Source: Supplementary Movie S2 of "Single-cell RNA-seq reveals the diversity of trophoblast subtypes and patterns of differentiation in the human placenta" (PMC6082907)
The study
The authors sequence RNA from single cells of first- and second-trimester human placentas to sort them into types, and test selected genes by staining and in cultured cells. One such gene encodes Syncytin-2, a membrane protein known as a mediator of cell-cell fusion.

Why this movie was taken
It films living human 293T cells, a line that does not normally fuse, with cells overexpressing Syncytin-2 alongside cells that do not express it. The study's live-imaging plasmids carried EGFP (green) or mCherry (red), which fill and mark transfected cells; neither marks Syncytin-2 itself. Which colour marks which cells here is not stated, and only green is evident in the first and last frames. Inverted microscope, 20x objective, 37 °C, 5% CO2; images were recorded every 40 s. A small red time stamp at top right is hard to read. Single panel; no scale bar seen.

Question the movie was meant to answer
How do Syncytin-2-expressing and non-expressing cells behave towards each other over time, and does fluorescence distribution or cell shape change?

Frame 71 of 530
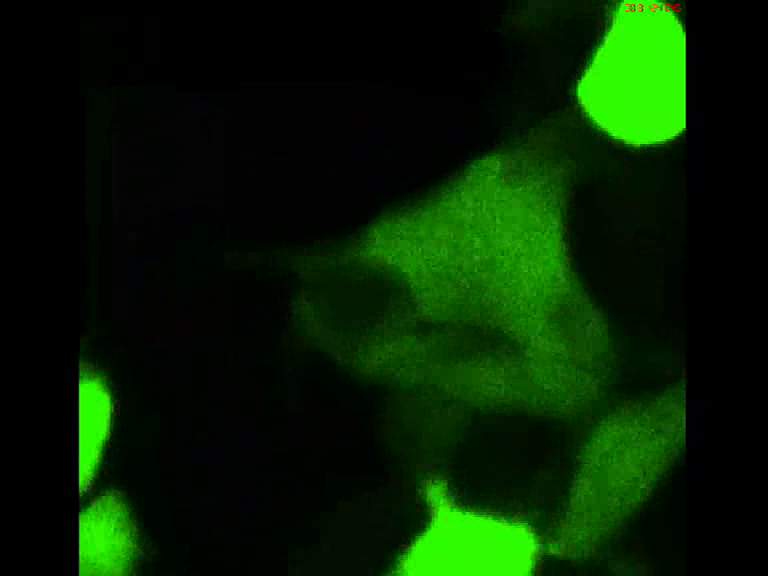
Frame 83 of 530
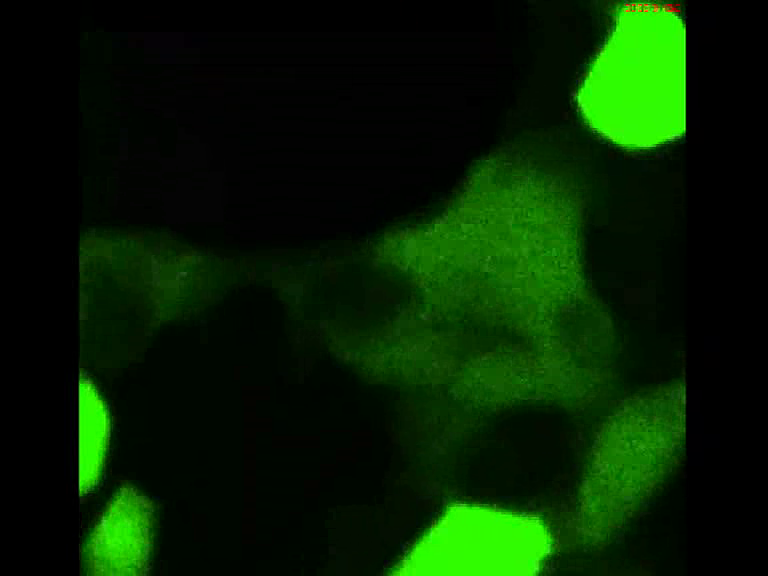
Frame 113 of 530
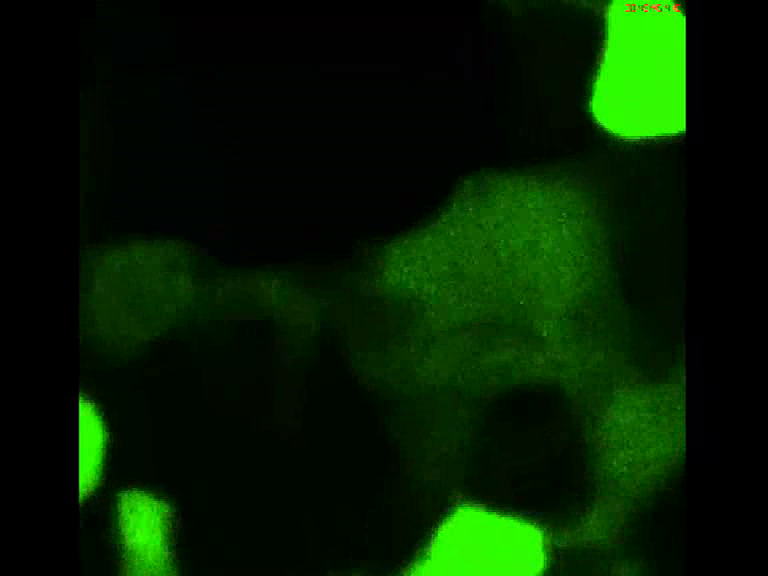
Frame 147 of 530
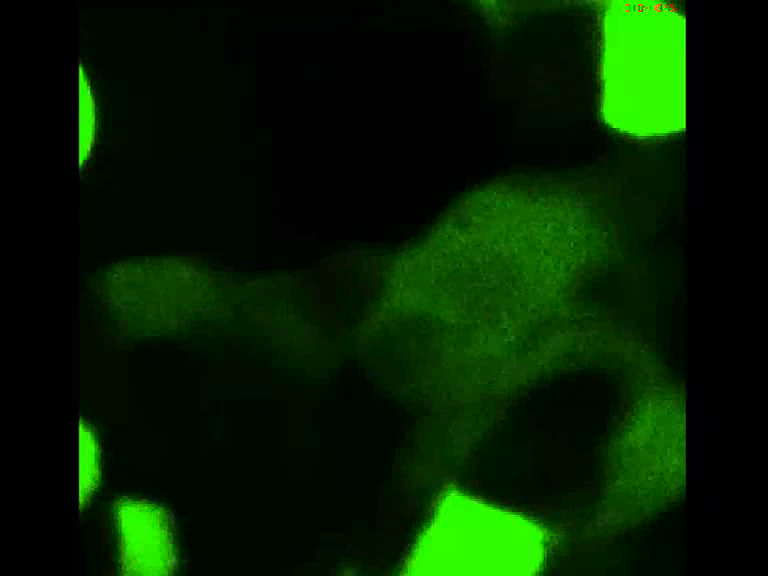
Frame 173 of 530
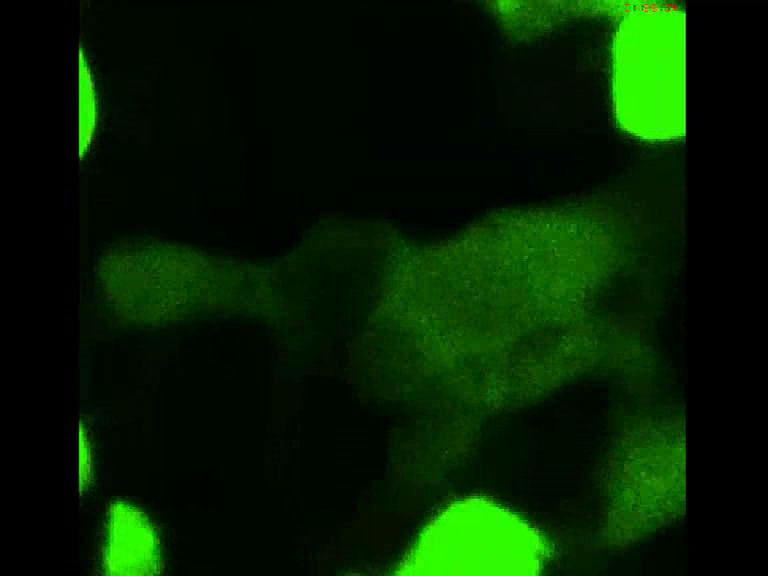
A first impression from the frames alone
The partner fills quickly, stalls at about half the mass's EGFP level, then equalises slowly. Seen: the neighbour is almost unlabelled at frame 71, has signal at 76, is clearly filled by 83-91, then holds at roughly half the mass's level to about frame 113. It approaches parity only around frames 173-197. The mass's upper body dims during the first step. Established: a small soluble protein should keep spreading through a lasting wide opening until its concentration is even. Inference: the pore may have opened, narrowed or resealed, then reopened or widened later. Alternatives are that the partner was thinner, so equal concentration looked dimmer, or that it compacted later. If the stall is real, this pairing shows a restrictive or transient fusion pore rather than one steadily widening opening.

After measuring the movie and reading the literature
Brightness pause after fusion, rise partly from shape
In the one cell pair filmed, green protein entered the fused neighbour within minutes, its brightness paused at half the donor's, and the later rise was at least half a change of shape, with a small further inflow not ruled out.

First, what could not be tested: there is no z-stack, volume marker or bleaching, so thickness and pore size are unmeasured. All S2 statements concern 1 cell pair.

The first reader saw a dark neighbour fill quickly with EGFP, pause at half the donor's level, then catch up, and suggested a pore that opened, narrowed and reopened.

The curve is largely there. The neighbour starts filling at frame 74-75 and reaches 51% of the mass by frames 85-90, with a time constant of about 1.7 min, as the mass loses a quarter of its brightness and a reference cell does not change. The ratio stays at 0.51 for about 20 min and climbs to about 0.71 by frames 171-180, short of parity by 197. Whole-body means give 0.68 then 0.92, so the 'half' depends on the pixels chosen.

A reopening pore requires the climb to be new EGFP. Much of it is not. When the climb starts (frames 141-165) brightness is up 22% while fixed-region totals are within -6 to +5%. By 166-197 brightness is up 34% and the total 14%; dividing by the reference cell gives 20% and 2%, dividing by the mass 41% and 20%. The total rose tenfold at the first step, so it can see an influx. The half-maximum outline shrank 19%, and the cell was partly out of view until about frame 140, which understates the plateau total. I read this as a spread cell drawing together and thickening, responsible for at least half of the rise.

Several measurements go the other way. The moving-boundary total was up 12% at 141-165, areas above fixed levels did not shrink clearly, the references disagree, and totals rose further after frame 200. A modest continuing inflow is therefore possible.

A round dark zone in the neighbour kept brightening through the plateau. Movie S1, 1 pair, also shows a fast step (1.6 min) and a slower round region (10.8 min), but no flat stall. A nucleus is plausible, yet published GFP permeability predicts faster filling. A colour difference across the S1 neck persists; blur from saturated neighbours may explain it.

The paper reports the fusion and shows stills in Fig S3a without kinetics. Nearest is PMC2646142, which describes fast opening and slow expansion for other fusogens. The two-step brightness curve is real as a measurement; its second step is substantially a projection effect, and a stalled or reopened pore is unsupported, with about 15% left for a lasting restrictive passage.

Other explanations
1) Restrictive or slowly widening passage with continuing inflow, ~0.25 (a pore that closed and reopened ~0.05 of this). For: residual total gain of 2-20% by 166-197 and more later; flat plateau; mass brightest 8,000 pixels down 3-7% over the later windows; in S1 a colour fraction that stays different across the neck (0.42 against about 0.73 at frame 175, 0.61 against 0.72 at 240). Against: the second rise starts without a rise in fixed-region totals; S1 ends lie beside saturated red and green cells whose blur could create the difference.
2) Slow filling of an inner compartment such as the nucleus, ~0.15. For: S2 dark zone tau about 21 min against 1.7 min for the bright zone; S1 round red region 10.8 min against 1.6 min. Against: published GFP permeability 0.111 um/s predicts under a minute (my calculation); the fixed ROI mixes filling with cell movement; it does not account for the smaller half-maximum area.
3) Focus, lamp or codec artefact alone, ~0.05. For: brightness wobbles shared by cells; blocky dark areas before frame 74. Against: plateau and rise survive as a ratio.

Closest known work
Nearest: PMC2646142 (opened), FAST-protein syncytia; its discussion states that fusion in C. elegans and yeast has a fast pore-opening stage and a slower expansion stage. Same two-stage idea as the first reader's; different fusogen, calcein transfer by flow cytometry.
PMC4723337 (opened): C. elegans EFF-1; content mixing and aperture widening followed as separate steps. No stall in the passages read.
PMC10112890 (opened): syncytin-dependent open-ended tubular connections; different cells, mainly transfer counts.
PMC5780497 (opened): GFP nuclear permeability, used against the nuclear rival.
PMC6082907 (source, opened): same event reported as fusion, no kinetics.
Left as new: only the intensity curve of this one pair; no new mechanism.

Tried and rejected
Two-exponential fit of the brightness ratio (rms 0.0155 against 0.064 for one): favours two steps but depends on shape. The same fit of signal share moved the second onset to frames 93-99 with a smaller gain (0.0054 against 0.0087; 0.0059 against 0.0083), so it does not reproduce the stall. My first statement that totals change by only about 1% held for one reference cell; a check shows it does not hold for others, so it is withdrawn. Mass depletion: small fall (summed mass -4 to -9%), confounded by movement out of the box. S1 two-colour fraction: fast step and slow tail, but neighbours of both colours are saturated. Saturated cells as lamp reference: unusable.

